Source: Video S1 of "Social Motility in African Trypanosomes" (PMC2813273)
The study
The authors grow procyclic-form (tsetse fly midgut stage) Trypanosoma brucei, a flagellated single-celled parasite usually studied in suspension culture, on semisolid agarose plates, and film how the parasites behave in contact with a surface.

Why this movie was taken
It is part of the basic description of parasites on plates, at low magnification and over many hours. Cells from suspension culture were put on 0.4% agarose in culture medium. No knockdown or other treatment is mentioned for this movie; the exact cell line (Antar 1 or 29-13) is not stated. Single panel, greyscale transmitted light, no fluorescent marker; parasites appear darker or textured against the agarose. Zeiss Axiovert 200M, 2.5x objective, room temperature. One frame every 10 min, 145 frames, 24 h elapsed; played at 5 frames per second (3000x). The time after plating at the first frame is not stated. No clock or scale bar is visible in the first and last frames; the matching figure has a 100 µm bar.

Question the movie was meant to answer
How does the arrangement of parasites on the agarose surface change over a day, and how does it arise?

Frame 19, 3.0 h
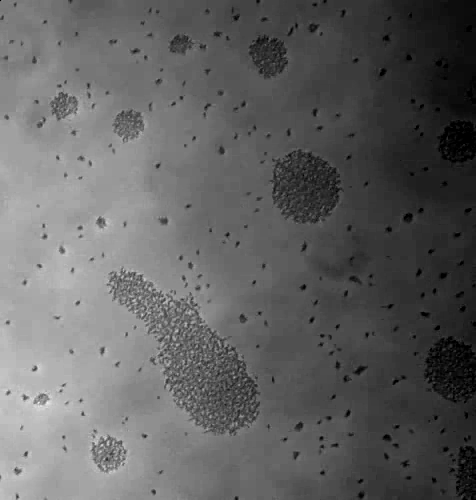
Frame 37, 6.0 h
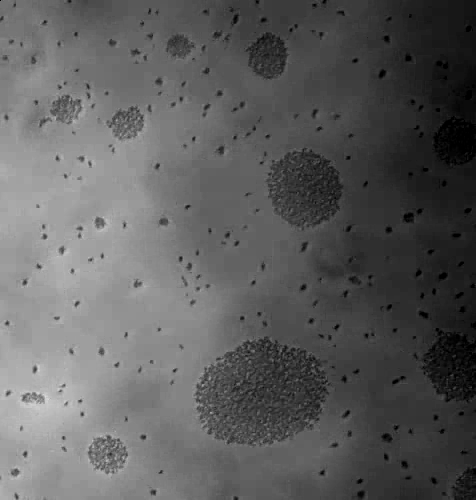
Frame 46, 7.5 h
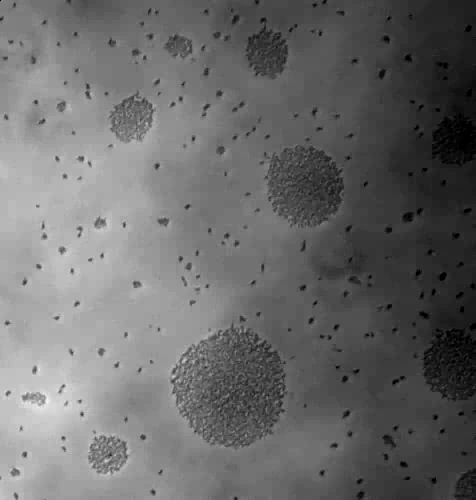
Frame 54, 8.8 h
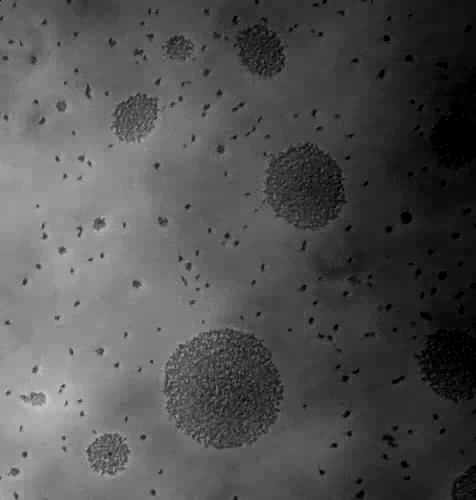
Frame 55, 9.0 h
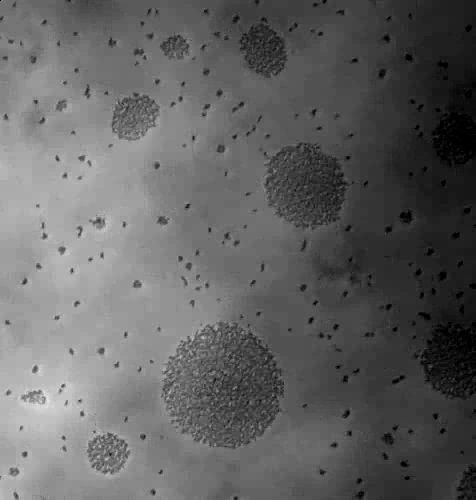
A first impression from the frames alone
Mergers are one-sided: the product settles on one partner's old site, not at their common centre. Seen: after the 3.0 h fusion the parasites first formed a long body reaching the neighbour, then by 4.0 h sat almost where the larger partner started. At 10.8-11.5 h the topmost group crossed more than its own diameter and the disc ended almost exactly on the central group's site, although the partners did not differ hugely in area. By eye, an area-weighted centre would lie well up toward the topmost group. Established: free, equivalent droplets coalesce about their centre of mass, and unequal capillary pressure can drain a smaller drop into a larger one. Inference: the receiving community is anchored to its site, the donor is drained by pressure difference, or the donor cells migrate actively. This asymmetry separates mechanisms better than the fact of fusion does.

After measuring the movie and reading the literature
Merging parasite groups often settle on one side
In one film of trypanosomes on a gel, six of eight mergers between groups drew toward or onto one partner's site (three of them complete and measured), while the merger of the two largest groups stayed at their shared centre for seven hours.

No test of cause was possible, and the general claim failed: of eight mergers in Video S1, six went toward one partner and two did not, and the single merger in another movie did not.

The best case is the topmost group joining the central one. Their footprints were similar, so an area-weighted centre would lie 46-47% of the way to the donor. Ten minutes after contact the elongated body sat at 38%; after 40-50 minutes at about zero, where it stayed for hours. The miss is about 60 pixels, roughly 145 um, far beyond stage drift or the wander of an unmerged group. The upper-left pair and the large community with its upper-left neighbour also settled on the receiver, making three complete, measured cases. The last first overshot past its old site and came back. Of the other three, one left a third or more of the donor behind, one was still relaxing, and one was judged by eye.

The strongest counterexample lies outside the first reader's frames. At 17 h the two largest communities fused, and for seven hours the product stayed at the area-weighted centre. A smaller merger went to an intermediate position before the next began. Video S3 ends at the area-weighted centre, but covers only 11 minutes.

What is seen is rapid joining, often followed by withdrawal from one side. The cause is untested. I favour a cell-filled liquid patch whose edges hold unequally (about 40%), but receiver edges moved too, the product overshot, and in the largest merger the receiver-side edge drew in before the shape stalled. Active migration of donor cells is nearly as likely and may act together with it. Simple drainage of smaller into larger is not enough: near-equal pairs were one-sided and one receiver had the smaller area, though thickness is unmeasured. Direction is a confound: the right-hand partner received in six of six one-sided mergers (post hoc), although unmerged groups did not drift right and the largest merger did not follow.

The paper describes mergers, scouts and pseudopods but not the resting place; Fig. 1 is sampled six-hourly and Fig. S1 ends at eleven minutes. Searches of open papers found fluid-like trypanosome collectives and merging bacterial microcolonies, not this measurement.

Labelled neighbours, thickness maps, immotile cells or beads, and a rotated plate would decide it. With eight linked events on one plate, this is a modest lead, not a mechanism.

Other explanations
1. Active migration of donor cells (about 30%). For: motile edge cells in Video S2; scouts and pseudopods, and the need for directional motility for projections in the paper; overshoot. Against: does not predict the stalled largest merger. Not separable from the preferred account here; both may act.
2. Directional bias across the plate: tilt, drying, light or chemical gradient (about 15%). For: the right-hand partner received in 6 of 6 one-sided mergers (two-sided sign test p = 0.03, post hoc, one plate), and the intermediate merger also moved right; two right-edge communities left the field between frames 62-66 and 67-80. Against: unmerged communities did not drift right, and the largest merger did not move to its right-hand partner.
3. Drainage of smaller into larger as sole cause (about 10%). For: the larger clearly received in large + upper-left and large + lower-left. Against: near-equal pairs were equally one-sided; one receiver was smaller in area. Thickness unmeasured.
4. Hidden thickness differences restore the centre of mass (a few per cent for central/topmost): optical density was similar, 0.37-0.38 vs 0.39-0.42, but that is a weak proxy. Cannot be excluded elsewhere.
5. Drift, splicing or segmentation artefact (<3% for central/topmost and large/upper-left): registration flat, f stable across thresholds.

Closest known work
Nearest opened: PMC2813273 (source). Same mergers and en masse movement; what is left as new is only the measured resting position, the two-stage course and the exception. PMC7987620 (opened at passages): trypanosome colonies as thin-layered fluid collectives; no merger analysis in the passages returned. PMC13489481 (opened at passages): agent-based trypanosome colonies with a cohesive surface-tension boundary; fingering, no positions after community merger. PMC4214818 (opened at passages): early procyclic migration and avoidance, not merger. Not opened, abstracts only: PMC8481357 (Flavobacterium microcolonies move collectively and merge), PMC8132470 (models of pilus-driven aggregates), PMC7387529 (spheroid fusion beyond the liquid-drop model), PMC8016194 (contact-line pinning). That sticking edges and unequal pressure can make drop merger asymmetric is established physics, stated from general knowledge.

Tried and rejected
A global texture threshold merged scattered cells with communities on the bright side and broke discs on the dark side; replaced by per-object thresholds with overlays inspected. Leaked or notched masks (large + central frames 99, 102, 104, 107 and looser thresholds; central frames 70 and 72 partly) were excluded or treated as approximate. Optical density as a thickness proxy was dropped except for neighbours in similar light. Area^1.5 weighting did not rescue central/topmost (expected 0.44-0.46). Rejected: 'always one-sided' (2 of 8 against, plus Video S3), 'larger always receives', and 'every merger first sits at the common centre'.

